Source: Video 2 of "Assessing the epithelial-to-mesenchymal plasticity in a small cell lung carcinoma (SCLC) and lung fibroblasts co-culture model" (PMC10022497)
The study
The authors grow human H69 small cell lung carcinoma cells with CCD8 normal lung fibroblasts, either mixed or separated by a permeable insert, and compare gene expression in the cells.

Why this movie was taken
It is part of the basic description of the mixed culture. H69 cells (red, PKH26 dye) normally grow in suspension as floating clusters; CCD8 fibroblasts (green, PKH67 dye) are adherent. Both were dye-labelled before co-culture; the dyes mark the cells and do not report gene activity. No drug or knockdown is mentioned for the movies. Single panel: phase contrast with red and green fluorescence overlaid, on an IncuCyte ZOOM, one image per hour. The text says 72 h, but the printed clock runs from day 0, 0:00 to day 3, 21:00 (93 h). Field 1.70 x 1.27 mm; scale bar 300 µm.

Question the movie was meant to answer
How do the cancer cells and fibroblasts behave towards each other over several days when cultured together?

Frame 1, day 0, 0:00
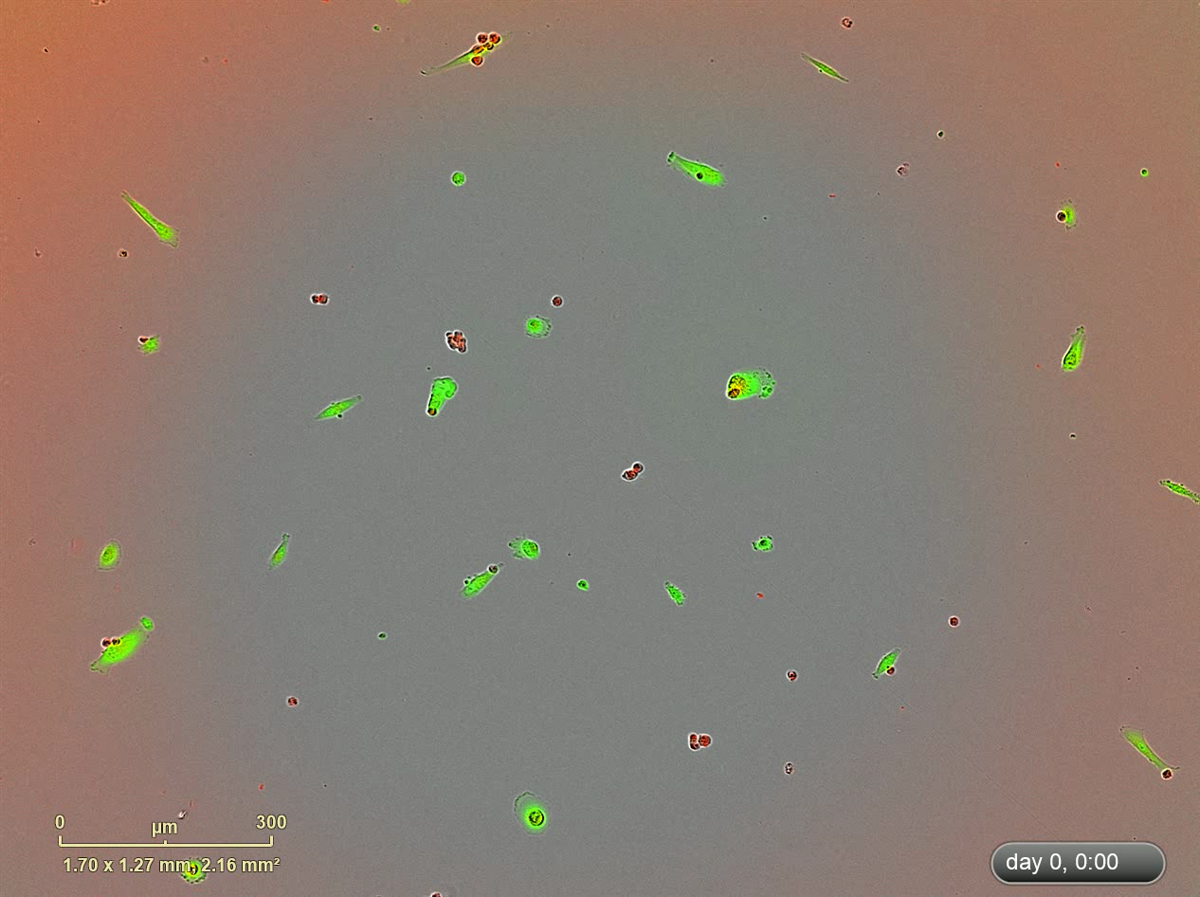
This co-culture pairs two cell types with opposite adhesion habits. CCD8 lung fibroblasts grip the substrate through integrin adhesions, polarise and crawl by actin-driven protrusion and rear contraction. H69 cells, from a small cell lung carcinoma, hold to one another rather than to the dish and normally grow as floating clusters. The experiment asks whether, over days, the tumour cells stay apart or associate with the fibroblasts, which could offer them anchorage, matrix and paracrine signals. PKH67 (fibroblasts) and PKH26 (H69) sit in membrane lipid, so they trace cell origin, and should dilute with division.

At the start of the clock the culture is sparse and the fibroblasts are at mixed stages of attachment. Some are already elongated spindles, while others are still compact with ragged margins, probably still spreading. The H69 cells remain small and round, single or in groups of a few cells, so large clusters have not formed. Several already touch fibroblasts, including a small group along one spindle cell, but a still frame cannot separate adhesion from chance settling. One broad fibroblast carries both dyes at one end, which could mean an overlying H69 cell, engulfed material or dye transfer.

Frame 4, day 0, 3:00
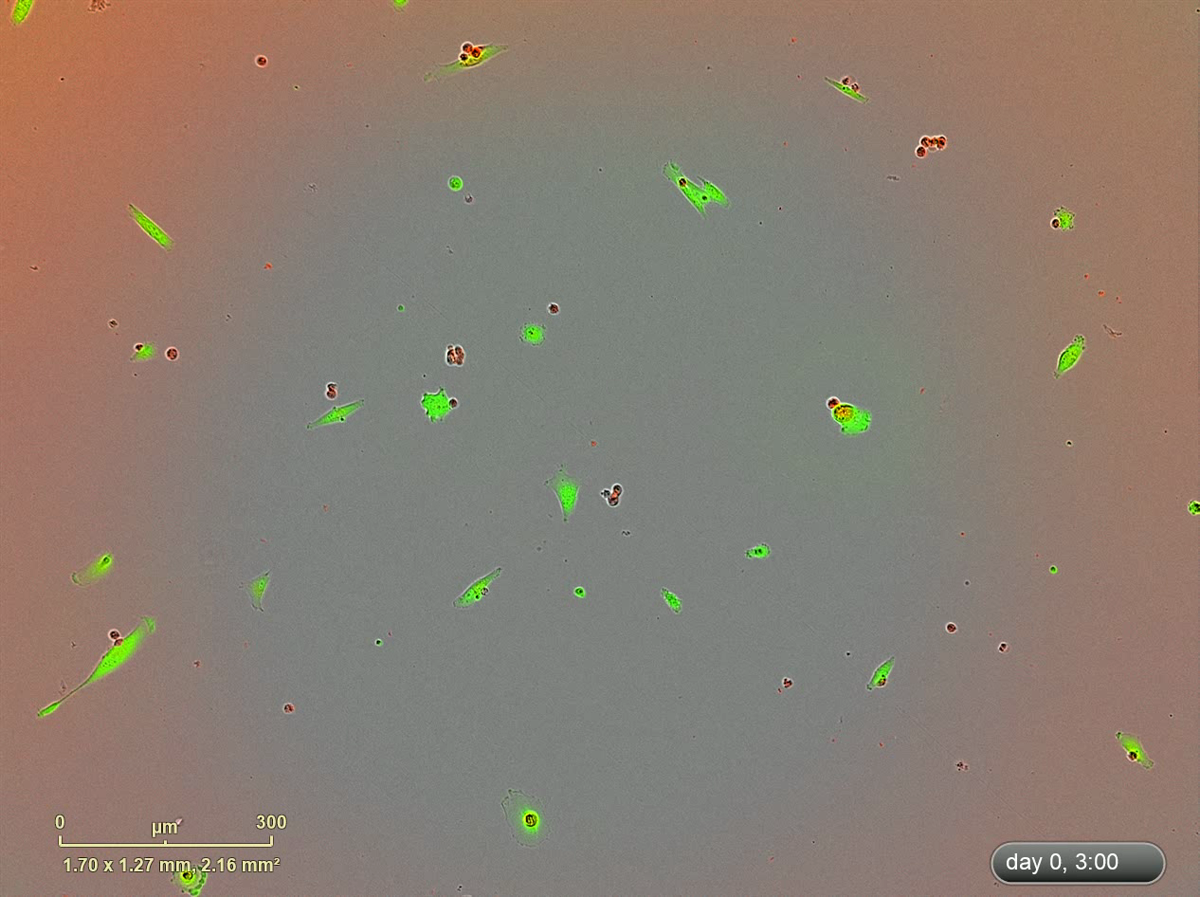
The fibroblasts are now polarising and migrating, and this motion shows that some H69 contacts are real attachments. The cell with both dyes has crawled roughly 150 µm with its H69 cell still at its rear. Its PKH26 patch travelled too, which weakens chance overlay but leaves engulfment, dye transfer or a firmly attached tumour cell possible. Another fibroblast, near the lower right, has shortened, and the H69 cell once at the tip of its process now lies on its body, probably drawn in by actomyosin contraction. Unattached H69 cells behave differently: one small group drifted out of view and another arrived, as expected without substrate adhesion.

A central fibroblast went from ragged to a long spindle within two hours, then shortened at its new position, consistent with protrusion followed by rear retraction. It ended near an H69 group, but one approach does not show attraction. Meanwhile, the upper-right spindle has acquired H69 cells, probably by capturing drifting ones.

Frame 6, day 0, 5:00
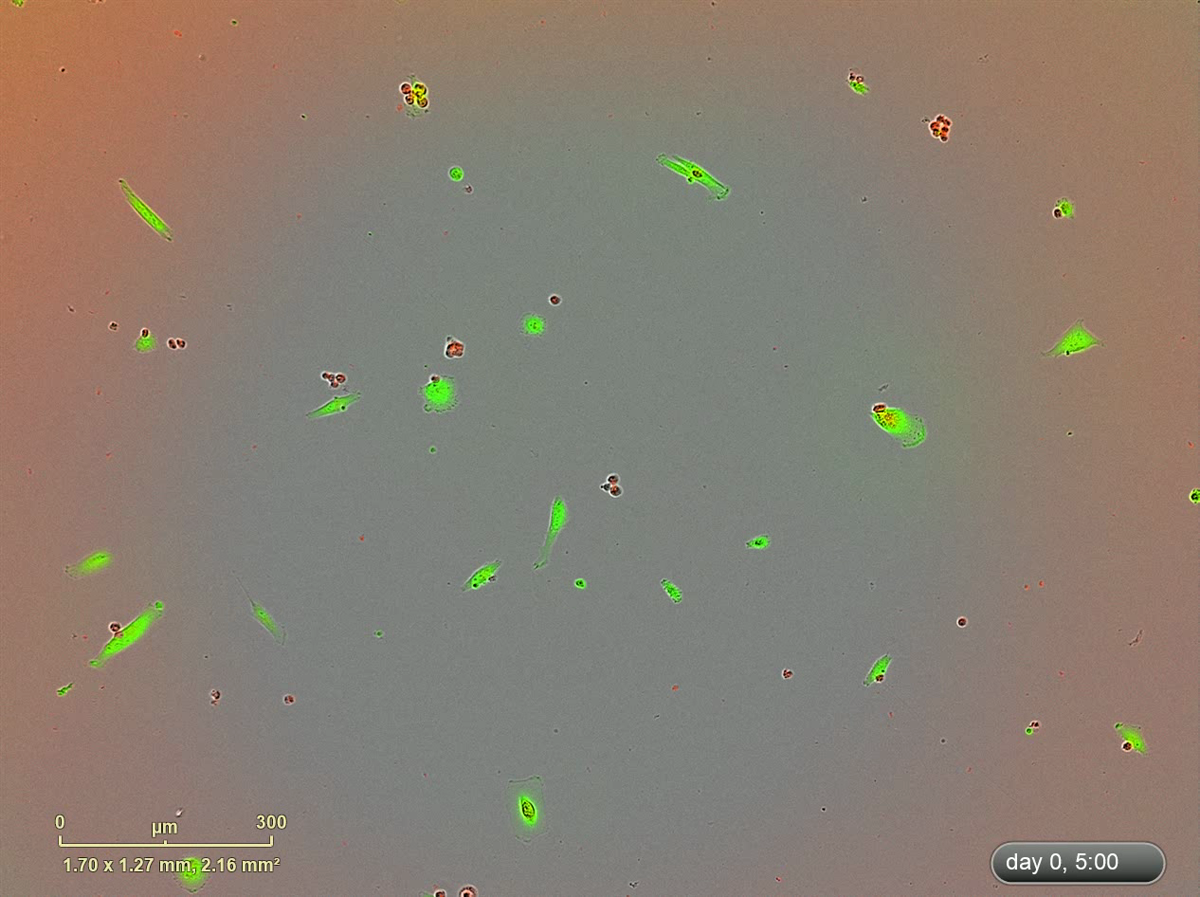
The fibroblasts keep cycling through protrusion and rear retraction, and they now differ in how they move the H69 cells they carry. The double-labelled fibroblast advanced about 70 µm behind a broad lamella, still towing its H69 cell. Its PKH26 looks granular and sits within the cell body, favouring internalised membrane or transferred dye, though not proving it. The upper fibroblast shortened from a spindle until it lay compact beneath its H69 group, shifting the group with it; contraction or weakened substrate adhesion could explain this. The long lower-left fibroblast pulled in its tail and left a PKH67-labelled fragment, probably where the rear adhesion held while the tail tore.

The central fibroblast turned away from its neighbouring H69 group, arguing against sustained attraction. Meanwhile, the free upper-right H69 chain has compacted into a larger rosette, consistent with cell–cell adhesion. A lone H69 cell became a pair, by division or arrival.

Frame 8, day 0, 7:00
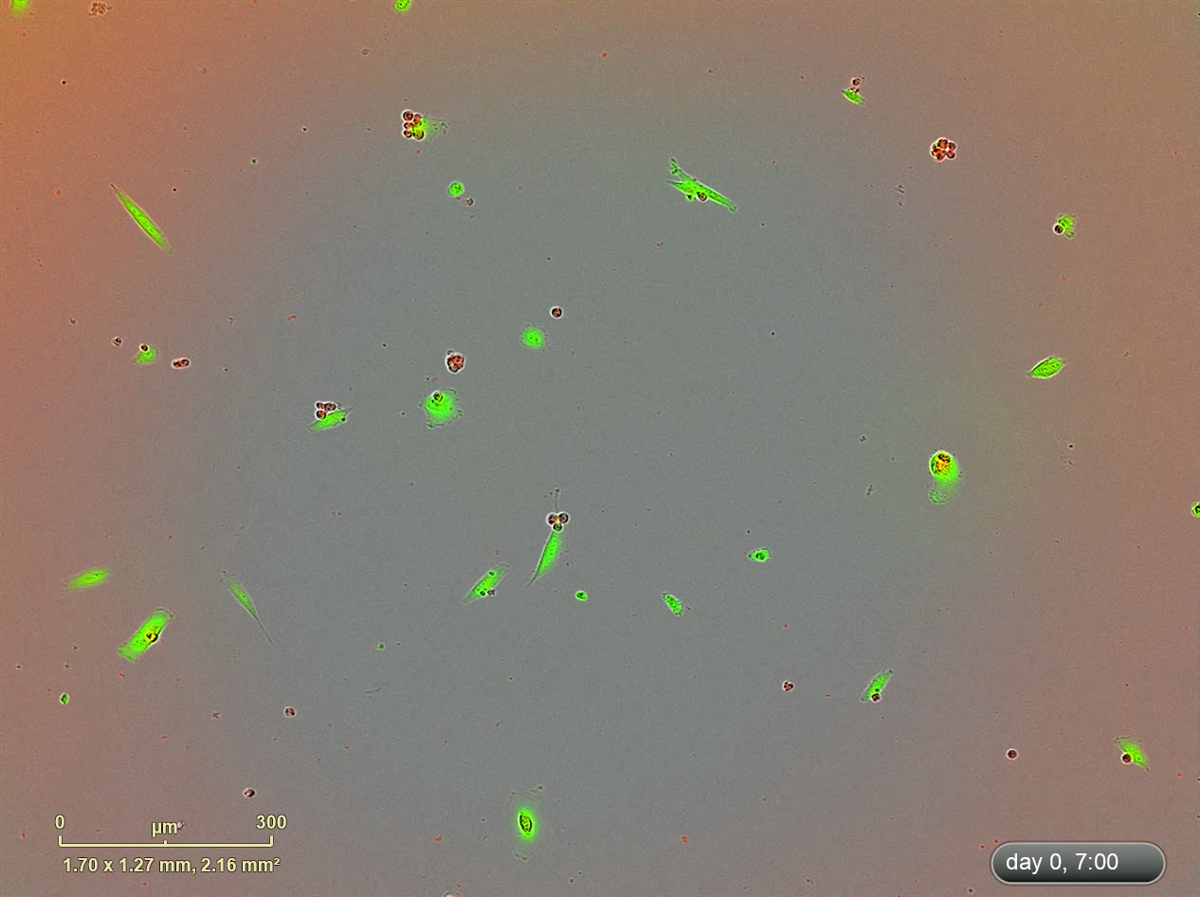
The fibroblasts are gathering H69 cells onto themselves, and flexible polarity seems to make that possible. The central fibroblast reversed: its body shifted away from the nearby H69 trio while a thin process remained pointing toward it. Within the next hour the intact trio moved about 80 µm and came to lie on that process. Unattached H69 cells elsewhere drifted the other way sideways, which favours a fine process catching and hauling the trio, though drift followed by capture remains possible. This contact weakens my earlier argument against attraction, without establishing chemotaxis.

To the left, another H69 group has closed the gap to its neighbouring fibroblast. The lower-left fibroblast contracted and its H69 cell moved from its flank onto its body. The upper fibroblast spread out again from beneath its tumour cells, so its compaction was temporary. The double-labelled cell turned, its PKH26 now concentrated in a rounded rear, still unresolved between engulfment and a cell on top.

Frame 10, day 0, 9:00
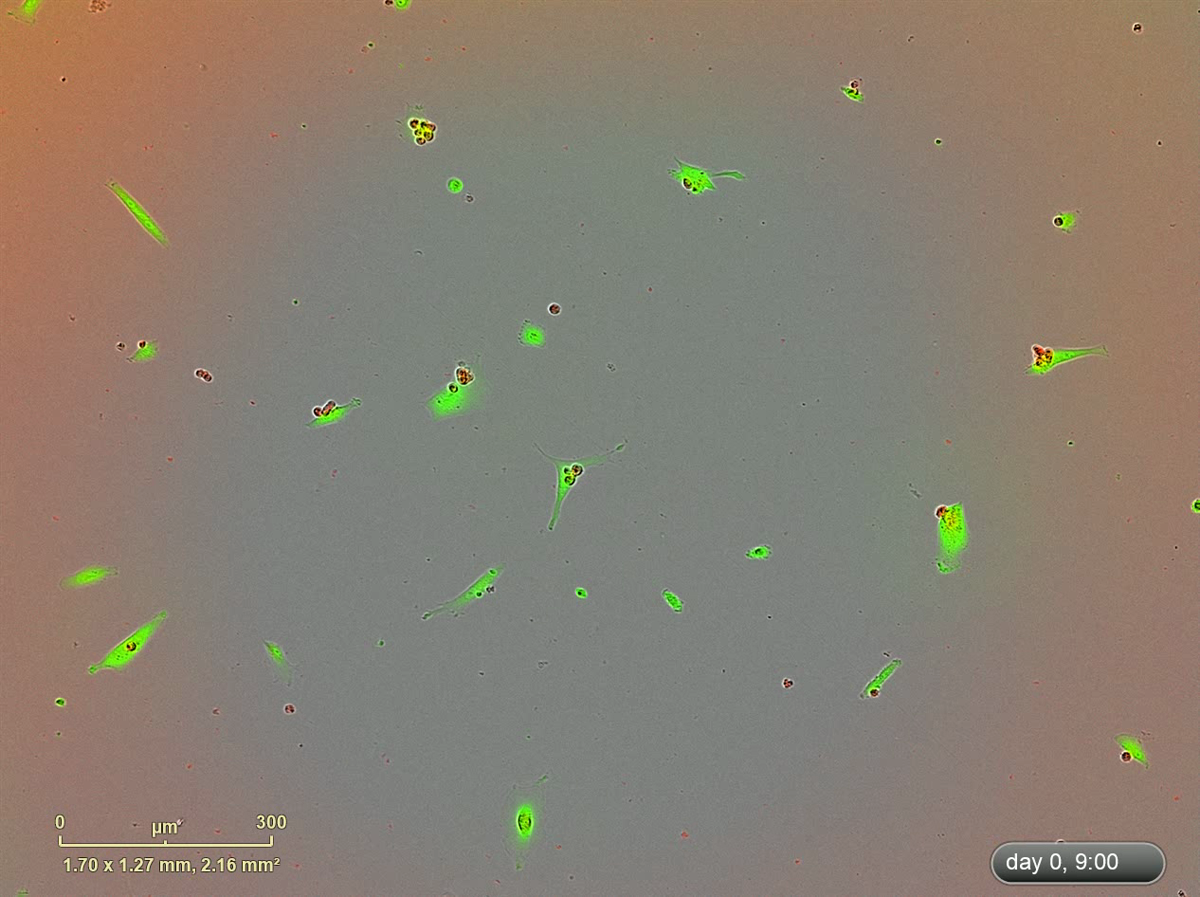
The fibroblasts are becoming collectors of tumour cells, with passive drift making the delivery and adhesion the capture. The free H69 rosette left its place, and within an hour a similar cluster, probably the same one, lay about 300 µm away beside the right-hand fibroblast. Other loose H69 cells shifted in broadly the same direction, so drift explains the journey better than chemotaxis. An hour later the cluster sat on that fibroblast, whose long process pointed away from it.

The central fibroblast then shows a contact maturing: its trio passed from process to flank to cell body as the fibroblast moved up and extended three protrusions. This fits adhesion combined with migration and contraction, and shows that its cargo does not prevent repolarisation. To its left, another fibroblast has now joined its neighbouring H69 group.

The double-labelled fibroblast moved on with a distinct H69 cell at its rear edge and granular PKH26 spread through its body. Attachment and dye uptake or transfer may therefore coexist. The upper fibroblast has contracted beneath its cluster again, so that shape is cyclical.

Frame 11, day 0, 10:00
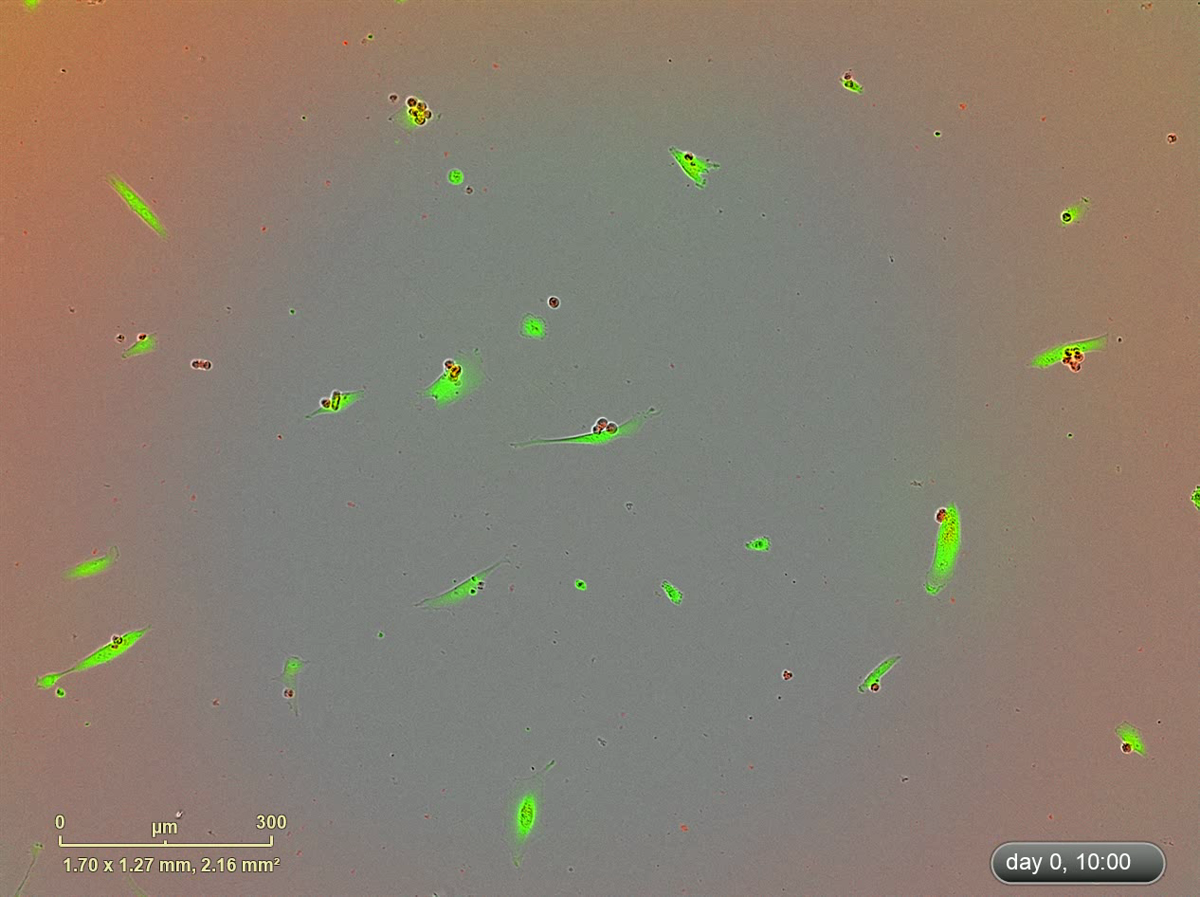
The fibroblasts are now making contacts by moving themselves, as well as receiving drifting tumour cells. A faint fibroblast at lower left crawled toward a lone H69 cell that barely moved, and now overlaps it with a process. This extends my drift-and-capture account, although one encounter could still be chance.

The central fibroblast resolved its three-way polarity into a bipolar spindle. It withdrew its lower arm, lengthened the opposite pair and moved its body about 70 µm, carrying the H69 trio intact. The trio now sits along the cell's edge, so attachment persists while its position on the host shifts. On the right-hand fibroblast, the H69 rosette moved from one end to mid-cell while both tips stayed almost fixed. Flow of the fibroblast's surface or movement of its body could do this, as could rolling of the cluster.

The lower-left fibroblast reversed, extending a swollen-tipped process to the PKH67-labelled fragment it probably left earlier. The upper fibroblast is spreading from beneath its cluster again, while the double-labelled cell elongated and kept its H69 passenger.

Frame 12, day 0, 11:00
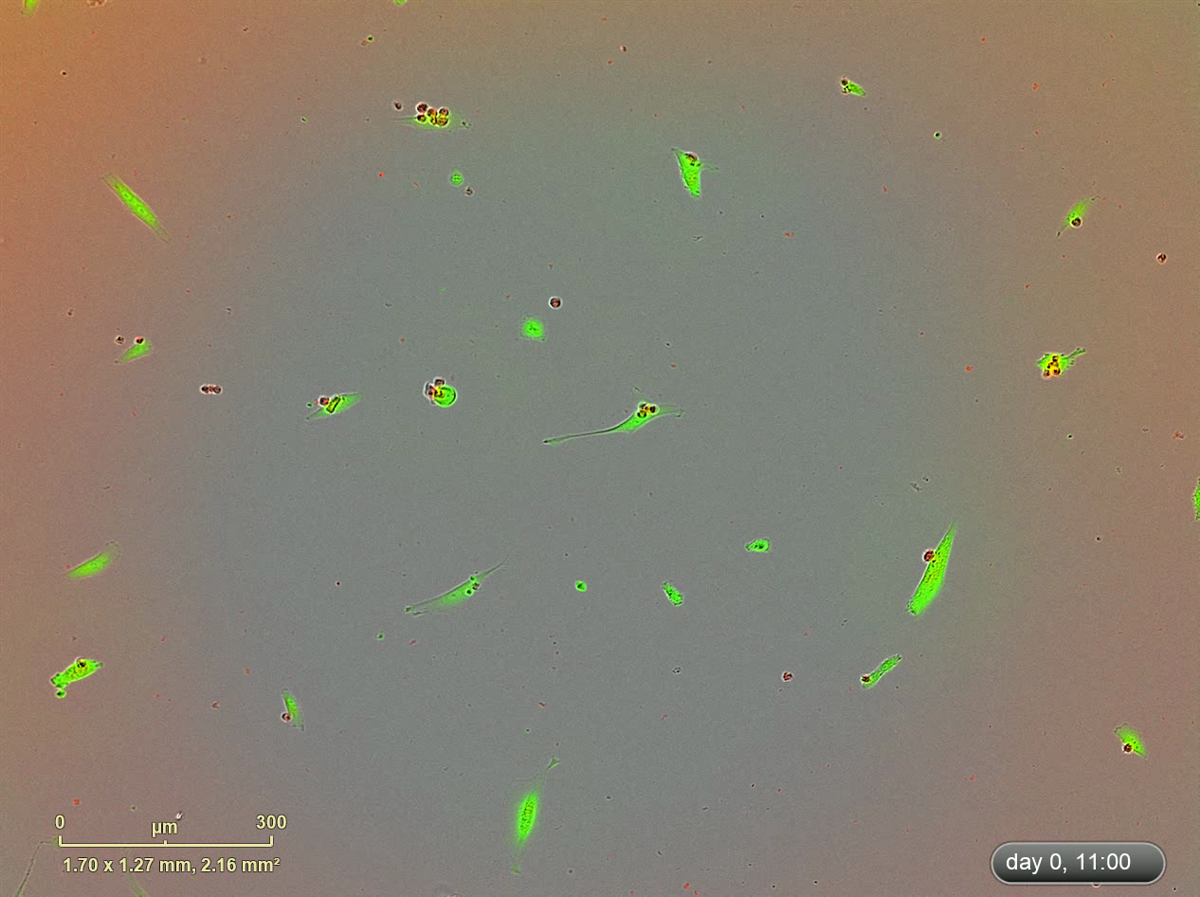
The fibroblasts are changing shape faster than their tumour cells detach, so adhesion is surviving quite different mechanical states. The central fibroblast has committed to one direction: its front advanced while its rear drew in to a thin tail, and the H69 trio moved about 60 µm with it, from its edge to over the cell body. On the double-labelled fibroblast, the H69 cell slid from the rear end to mid-flank as the opposite end advanced, again showing firm but mobile attachment.

One broad fibroblast, left of centre, has rounded into a phase-bright ball with its H69 cells still alongside. Mitotic rounding is possible, but so is contraction with loss of substrate adhesion; division would settle it. The right-hand and lower-left hosts shortened beneath their cargo, while the upper fibroblast lengthened, its rosette loosening into a row.

The lone H69 cell reached at 10:00 has now moved with its fibroblast, consistent with capture, although a free H69 pair drifted a similar distance.

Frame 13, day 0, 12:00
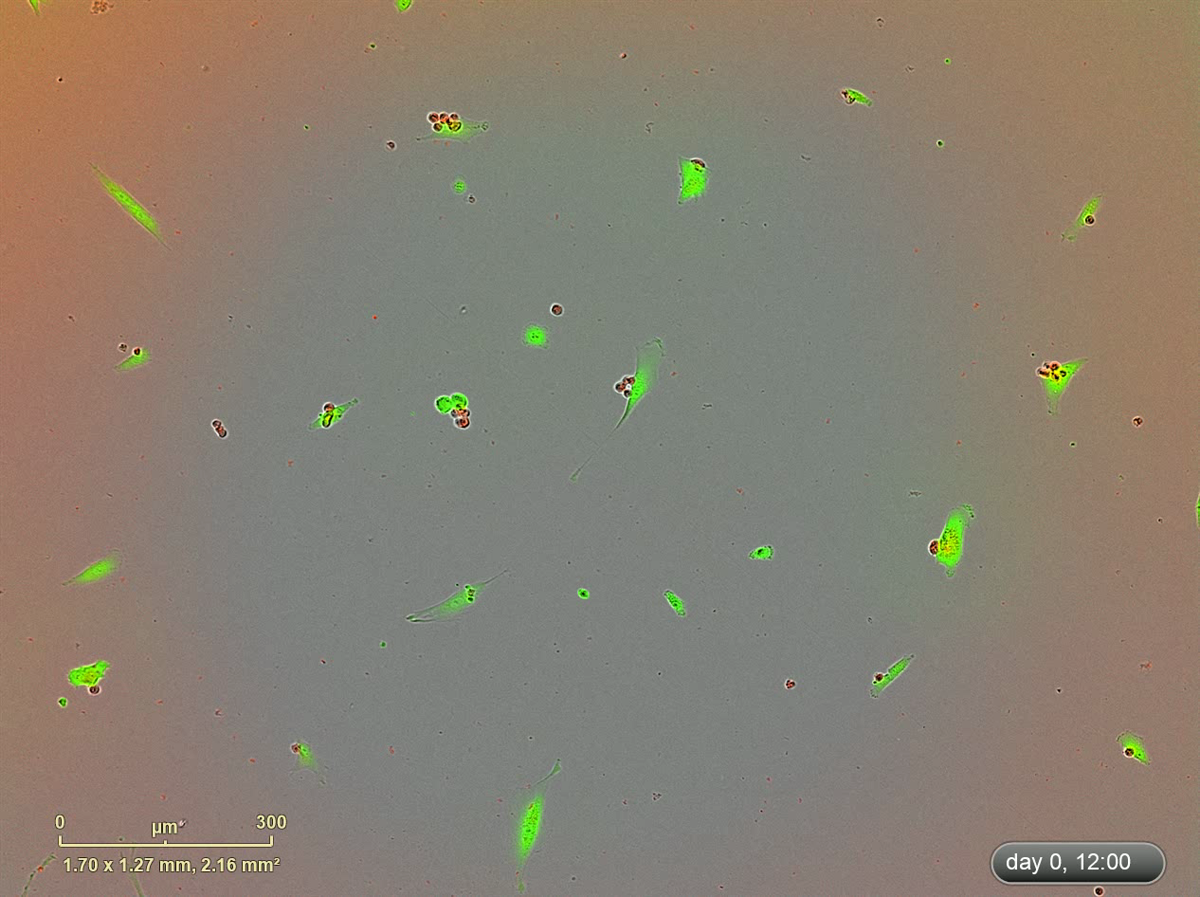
The fibroblast that rounded up at 11:00 now appears as two rounded, PKH67-labelled bodies pressed together, so mitosis is now the best explanation. Actomyosin rounding followed by cleavage fits the one-hour interval, although respreading into two separate cells would confirm it. Its H69 cells remain beside the pair but have moved to the other side, suggesting that their attachment survived division.

The central fibroblast turned its front sharply upward and withdrew most of its tail, leaving only a faint strand behind. Its H69 trio moved from over the body to the flank. The right-hand fibroblast spread from beneath its rosette into a three-cornered shape, again showing that cargo does not block protrusion.

The double-labelled fibroblast shortened and broadened, with granular PKH26 at its centre while a distinct H69 cell sits on its edge. This strengthens the case for dye uptake or transfer alongside attachment. The lower-left fibroblast pulled away from its PKH67 fragment without reabsorbing it.

